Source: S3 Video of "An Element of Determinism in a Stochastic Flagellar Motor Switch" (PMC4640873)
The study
The authors track the marine bacterium Vibrio alginolyticus, strain YM4, which swims with a single polar flagellum. When the flagellar motor turns counter-clockwise (CCW) the flagellum pushes the cell body (forward swimming); when it turns clockwise (CW) it pulls the body (backward swimming). They measure how long the motor stays in each state.

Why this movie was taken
It is one of four short example clips showing how the motor's state is read from the motion of the cell body. A freely swimming, unlabelled cell was filmed in a 10 µm deep chamber with a 60× objective and a CCD camera. There is one greyscale panel, with no fluorescent marker, printed clock or scale bar. The paper gives 30 frames per second (about 33 ms per frame) and 0.25 µm per camera pixel for these recordings; the clip appears enlarged, so its displayed pixels are smaller, and its playback timing is not stated. The medium for this clip is not stated.

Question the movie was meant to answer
Do the swimming direction and body orientation of the cell change during the clip, and if so, how, and how precisely can the moment be placed?

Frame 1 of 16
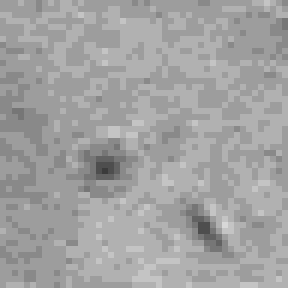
Vibrio alginolyticus YM4 swims with one helical filament at a single cell pole, joined by a flexible hook to a rotary motor that, in other work, is shown to run on sodium influx. CCW rotation makes the filament push the body; CW rotation makes it pull. Switching is known to be controlled by the chemotaxis protein CheY-P. Previous studies describe a cycle in which a CCW-to-CW switch makes the cell back up nearly along its path, whereas soon after the return to CCW the compressed hook can buckle and swing the body to a new heading, a "flick". The experiment tests whether such changes in body motion reveal when the motor switches.

Two candidate bodies are present. One is clearly rod-shaped, roughly 2.5–3 µm long if each visible block is one camera pixel, and lies obliquely near the focal plane. The other is compact and diffuse; it could be a cell tilted along the optical axis, a cell out of focus, or a particle. Motion will have to show which is the swimmer.

The filament is too thin to see here, so neither the flagellated pole nor the motor's direction can be read yet. The rod's long axis gives its possible swimming line, but not which way along it the cell travels.

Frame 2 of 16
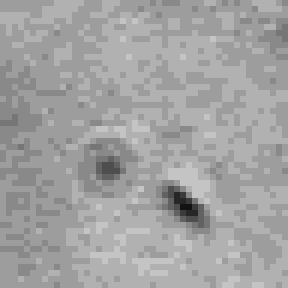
The rod is the swimmer. Between these frames its body advances about five blocks, nearly along its own long axis, with the end nearer the compact body leading. That is about 1.3 µm, or roughly 40 µm/s if each block is one camera pixel and the frames are consecutive at 30 per second, a plausible speed for *Vibrio*. Axial travel this large in one step fits flagellar thrust; diffusion would move a cell this size only a few tenths of a micrometre.

The body axis turns by perhaps 5–10°, close to what these few pixels can resolve, so wobble from counter-rotation against the flagellum or Brownian rotation could explain it; it is not evidence of a flick. The rod's stronger contrast probably means a change in height or tilt relative to focus.

The compact body stays put, so it is probably a non-swimming cell or particle. The rod's leading end is now known, but not its flagellated pole, so CCW pushing and CW pulling both remain possible.

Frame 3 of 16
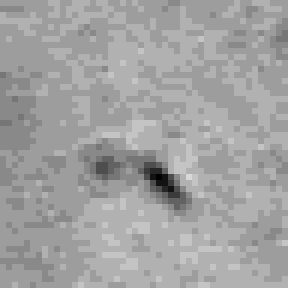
The motor keeps turning in one sense and the cell continues the same run. The rod advances another five to six blocks with the same end leading, about 1.4 µm, or roughly 40 µm/s under the earlier assumptions, so its speed is unchanged within the resolution. At this scale viscous drag stops a cell almost at once when thrust ends, so an equal second step means the flagellum pushed or pulled through most of this interval. A reversal lasting a substantial part of it would have shortened the step.

The body axis stays aligned with the path and shows no further clear turn, which favours wobble or Brownian rotation for the small earlier change and gives no sign of a flick. CCW pushing and CW pulling still cannot be told apart.

The leading end now nears the compact body, whose blurred outline merges with the rod's. They may lie at different depths, so this does not show contact. The compact body's centre barely moves, again consistent with a non-swimming cell or particle.

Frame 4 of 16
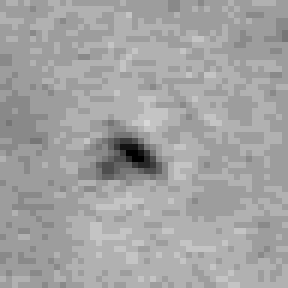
The motor still drives the same run, and the cell keeps its thrust as it passes beside the compact body. The rod advances about six and a half blocks with the same end leading, roughly 1.6 µm or just under 50 µm/s under the earlier assumptions. That is about a block longer than the previous steps, and with outlines this close I would not read it as acceleration. A motor reversal lasting much of this interval would have shortened the step.

The body axis turns by no more than a few degrees once the neighbour's blur is allowed for, and the path continues along the previous line, so there is no sign of a flick or of a knock that reorients the cell.

The compact body hardly shifts and the rod neither stalls nor visibly deflects, which argues against a firm collision or sticking; they probably pass at different depths or with a narrow gap. Nothing yet separates CCW pushing from CW pulling, because the flagellated pole remains unseen.

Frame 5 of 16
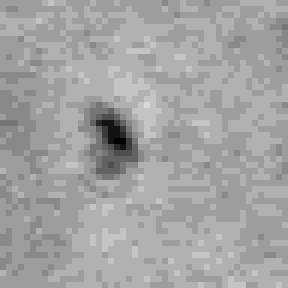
The motor still drives the same run, and the cell slides past the compact body. The rod's centre advances a little under five blocks along its axis, roughly 1.2 µm or 36 µm/s under the earlier assumptions. The neighbour, previously beside its middle and leading half, now lies against its trailing end. This is the shortest step so far, by about a block compared with most. Measurement scatter could account for it; extra drag from the close pass is possible but not shown. The forward travel leaves little time for a reversal.

The rod appears to steepen beside its neighbour, but that comes from the two outlines merging: allowing for the neighbour's blur, the body axis changes by less than about 5° and the path stays on the same line. The pass therefore neither knocks the swimmer off course nor starts a flick, and the straight path gives no sign of the curved swimming known near walls.

The compact body barely moves, so the swimmer has not visibly dragged it along.

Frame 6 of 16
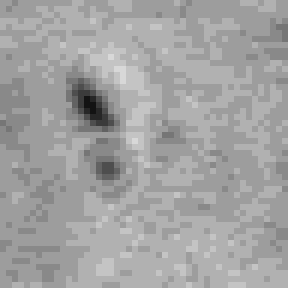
The motor still drives the same run, and the cell has now pulled clear of the compact body without sticking to it. The rod advances about six blocks with the same end leading, roughly 1.5 µm or 44 µm/s under the earlier assumptions, so passing its neighbour left no lasting loss of speed. A full step again leaves little room for a reversal within the interval.

The body axis turns by 6–9° as the cell clears its neighbour and now sits a few degrees off the path, which itself stays straight. Wobble of the body against its turning flagellum, Brownian rotation or a slight interaction with the neighbour could each do this; it is far too small, and lacks the backward step, for a flick.

The compact body shifts by less than a block, consistent with a non-swimming cell or particle. If the flagellum is pushing, the unseen filament would now trail near it; its stillness neither confirms nor excludes that, so CCW and CW both remain open.

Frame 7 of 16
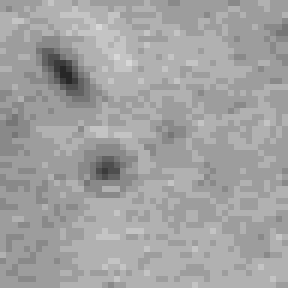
The motor still drives the same run, now with the swimmer well clear of its neighbour. The rod advances about seven blocks with the same end leading, roughly 1.8 µm or a little over 50 µm/s under the earlier assumptions. That is the longest step so far, by about a block over the average, but steps in this run have varied by as much, so it is not firm evidence of faster rotation or of recovery from drag beside the neighbour. A step this long leaves little room for a reversal.

The body axis changes by only 3–5°, back toward the path, so the slight turn after the pass did not develop into a lasting reorientation, and there is no flick. The trailing half has become fainter than the middle, probably because the body has tilted or shifted slightly relative to focus.

The compact body stays in place. If it is stuck to a wall it would not report a weak flow, but the cell's travel stays aligned with its own axis, as propulsion predicts. The sense of motor rotation remains unresolved.

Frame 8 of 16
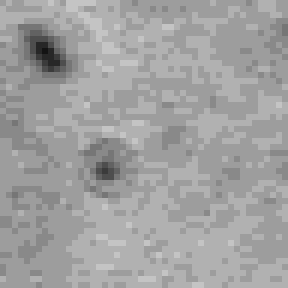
The motor still drives the same run, with no resolved reversal. The rod's centre advances a little under five blocks with the same end leading, roughly 1.2 µm or 35 µm/s under the earlier assumptions. That is about a third less than the last step and equals the shortest earlier one, made beside the neighbour, so ordinary scatter could explain both extremes. A reversal confined to a few milliseconds at the end of the interval would also shorten the step by this much, and cannot be excluded from this frame alone.

The body axis stays within a few degrees of its previous angle, so there is no flick. The cell looks one to two blocks shorter and more compact, with its trailing end closing up more than its leading end advances. A slight tilt or shift in depth probably explains this; less motion blur from a brief slowing is also possible.

The compact body stays put. CCW pushing and CW pulling remain indistinguishable.

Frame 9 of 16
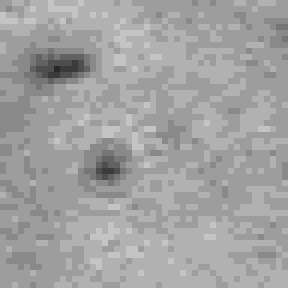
The motor has probably switched from CW to CCW, ending the long run as a backward one and starting forward swimming with a flick. The rod's centre moves straight back along its old path, toward the compact body, by just over three blocks (about 0.8 µm), while its axis swings by nearly 60°. The backward shift implies reversed thrust, and a swing this large far exceeds the several degrees expected from Brownian rotation in 33 ms. A collision could turn the cell but would not readily drive it back this far.

In other work flicks occur only on return to CCW (PMC3072974), with the hook buckling within about 10 ms (PMC8478464), so reversal and flick can fall within one frame interval. The flagellum would then sit at the previously leading pole, having pulled the body until now and now pushing it. Backing this far at the speed of the long run would use most of the interval, so the switch probably fell within about 10 ms of the first of these frames, on either side, with no long pause. Travel along the old line rather than the new axis suggests reversal first and swing afterwards, although the order is not resolved. Continued travel with the formerly trailing end leading along the new axis would support this reading.

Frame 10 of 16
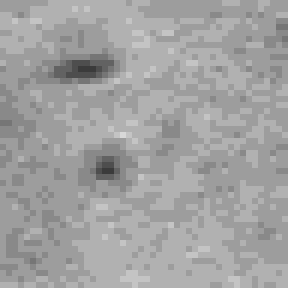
The flagellum now drives the cell along the new heading, which supports the predicted CW-to-CCW switch and flick. The rod advances about four blocks, roughly 1.0 µm or 30 µm/s under the earlier assumptions, along its new axis to within wobble and measurement error. If the swing was the smaller angle, 50–60°, the formerly trailing end now leads, as expected for a flagellum that pulled through the long run and now pushes. The two ends look alike, so a larger swing that kept the old leading end in front is not strictly excluded, but the backward shift argues against it.

The axis has turned no more than about 10° further, so the reorientation was essentially complete by the previous frame. Such a brief turn followed by a straight path fits a hook that buckled and realigned, although neither hook nor filament is visible. The step is a block or two shorter than before the turn, perhaps through slower swimming or travel out of the focal plane.

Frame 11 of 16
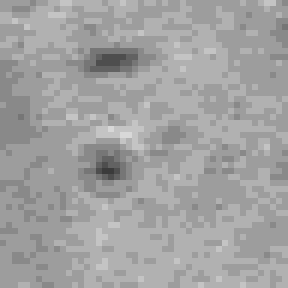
The motor keeps the sense of rotation it took up at the switch, and the flagellum now drives a sustained run along the new heading. The rod advances another four to five blocks with the same end in front, roughly 1.2 µm or 35 µm/s under the earlier assumptions. Its path and body axis agree to within about 10°, and the axis shows no clear further turn. This persistence is what a realigned hook and filament pushing under CCW rotation should produce. A chance knock would leave the cell turned but would not explain the lasting exchange of leading end.

The step lies between the last one and the pre-flick steps, so the previous short step may have been measurement scatter. Any remaining difference from the long run is too small to assign to CW versus CCW swimming. The body looks slightly shorter and paler, probably because it has tilted or shifted in depth, which would also shorten its projected travel. The compact body stays put.

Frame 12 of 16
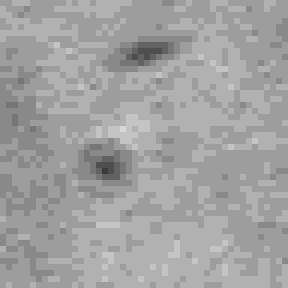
The motor keeps its post-flick sense, probably CCW, and the flagellum drives the cell on with the same end leading. The rod's centre advances about five blocks, roughly 1.3 µm or just under 40 µm/s under the earlier assumptions. That is much the same as the last step and a little below the long run's average, though within its spread, so a steady push at slightly lower speed and simple scatter both remain possible. The longer projected body, with a faint trailing end, is consistent with the rod lying flatter now, though blur along the path could also lengthen it.

The axis turns by about 7°, bringing it into line with a path that stays straight. The body had lagged about 10° behind its heading, so this small turn is more like wobble or settling onto the path than a new change of course. There is no backward step, so it does not suggest a second flick, and a near full-length step leaves little room for a return to CW. The compact body stays put.

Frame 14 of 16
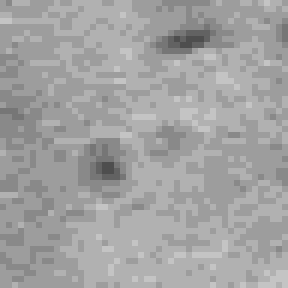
The cell keeps swimming forward, probably under CCW rotation, but slows. The rod covers about four and a half blocks in the first interval and three in the second, with the same end leading: roughly 1.1 and 0.75 µm, or 33 and 23 µm/s under the earlier assumptions. The second is its slowest forward step so far. The axis stays within about 10° of a straight path, so there is no second flick.

All five post-flick steps are shorter than the long run's average. In other work, *V. alginolyticus* near surfaces swims backward faster than forward, which would fit pulling before the flick and pushing after it. No wall is visible, though, and tilt out of plane could also shorten the steps. A motor that simply turns more slowly CCW is less favoured, because trapped cells of this strain rotate their flagella at similar speeds in both senses (PMC3072974).

A CCW-to-CW switch lasting only a few milliseconds just before this frame could also have cut the last step; only later backing along this path would show it.

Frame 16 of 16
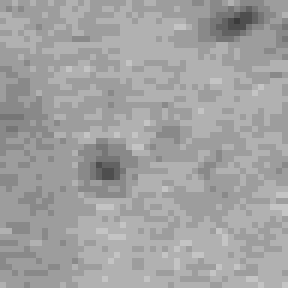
The motor keeps its post-flick sense, probably CCW, and the flagellum pushes the cell on with the same end leading. The rod covers about four and a half blocks and then four, roughly 1.1 µm per interval or 32 µm/s under the earlier assumptions. It does not back up, which argues against a lasting switch to CW just before frame 14.

The body axis turns by 5–15° in the last interval and the path bends by about 10° with it. With forward travel continuing, this is a slight change of course, of the size wobble, Brownian rotation or a change in tilt could give, rather than a second flick; no later frame shows whether it persists.

The clip thus contains one clear reversal with reorientation, placed to within about 10 ms of frame 8 if swimming speed held steady, and in any case to about one frame interval (33 ms). Swimming averages about a quarter slower afterwards, though the cause is unresolved. Both runs are cut off by the clip, so each motor state lasted at least about 0.2 s, but neither full duration can be measured.

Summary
Vibrio alginolyticus YM4 swims by turning a helical filament at one pole. CCW rotation pushes the body and CW pulls it. Viscous drag stops the body almost at once when thrust ends, so its motion closely follows the motor.

At 30 frames per second, with each block taken as one camera pixel, the cell made one long straight run from 0 to about 0.23 s (frames 1–8). It averaged about 43 µm/s with the same end leading, and passed a compact neighbour without sticking or changing course. By about 0.27 s (frame 9) it had moved straight back about 0.8 µm and its axis had swung nearly 60°. It then swam along the new heading, probably with the formerly trailing end leading, until about 0.5 s (frame 16), averaging roughly 32 µm/s.

The motor probably switched from CW pulling to CCW pushing. In other work flicks occur only at this switch (PMC3072974), when the newly compressed hook buckles (PMC8478464). Filament and hook are invisible here, so this reading rests on body motion.

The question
The movie answers this partly. Direction and orientation clearly change once: frames 1–8 show one run, frame 9 the backward shift and turn, and frames 10–16 the sustained new run. The travel heading changes by roughly 117°, equivalent to a reversal plus a swing of about 60°. That is well short of a plain reversal and within the broad range of flicks of this species (PMC4659942). The paper's companion clips agree: cells described as switching CCW to CW back up with little immediate turn of the body, whereas the one described as switching CW to CCW swings by about 70°.

The switch is placed to about one 33 ms interval if displayed frames are consecutive camera frames. The length of the backward step suggests it fell within about 10 ms of frame 8, with no long pause. Reversal probably came before the swing, because the cell backed along its old line, but the two are not resolved. CW-to-CCW is inferred from the flick. The clip cuts off both runs, giving only minimum durations of about 0.2 s each.

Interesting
1. The reversal and turn fit within about one frame, so the hook probably buckled within tens of milliseconds of the switch. I am fairly confident of a flick, but not of its delay. High-speed imaging with a labelled filament, and a comparison with stiffened hooks, would test this.

2. The cell swam about a quarter slower after the turn, and every later step was shorter than the first run's average. Pulling near a wall may be faster than pushing, but tilt, depth, weak flow or motor speed could also explain it. Confidence is low with one cell. Three-dimensional tracking of many cells at known wall distances would test it.

3. The compact body moved less than about one block in 0.5 s, whereas a free micrometre-sized particle should diffuse further. It is probably attached to a wall, or is dirt in the optical path, and the swimmer passed it without deflection, perhaps at another depth. Focus stacks would locate body and wall, and moving the stage would separate an attached body from dirt.

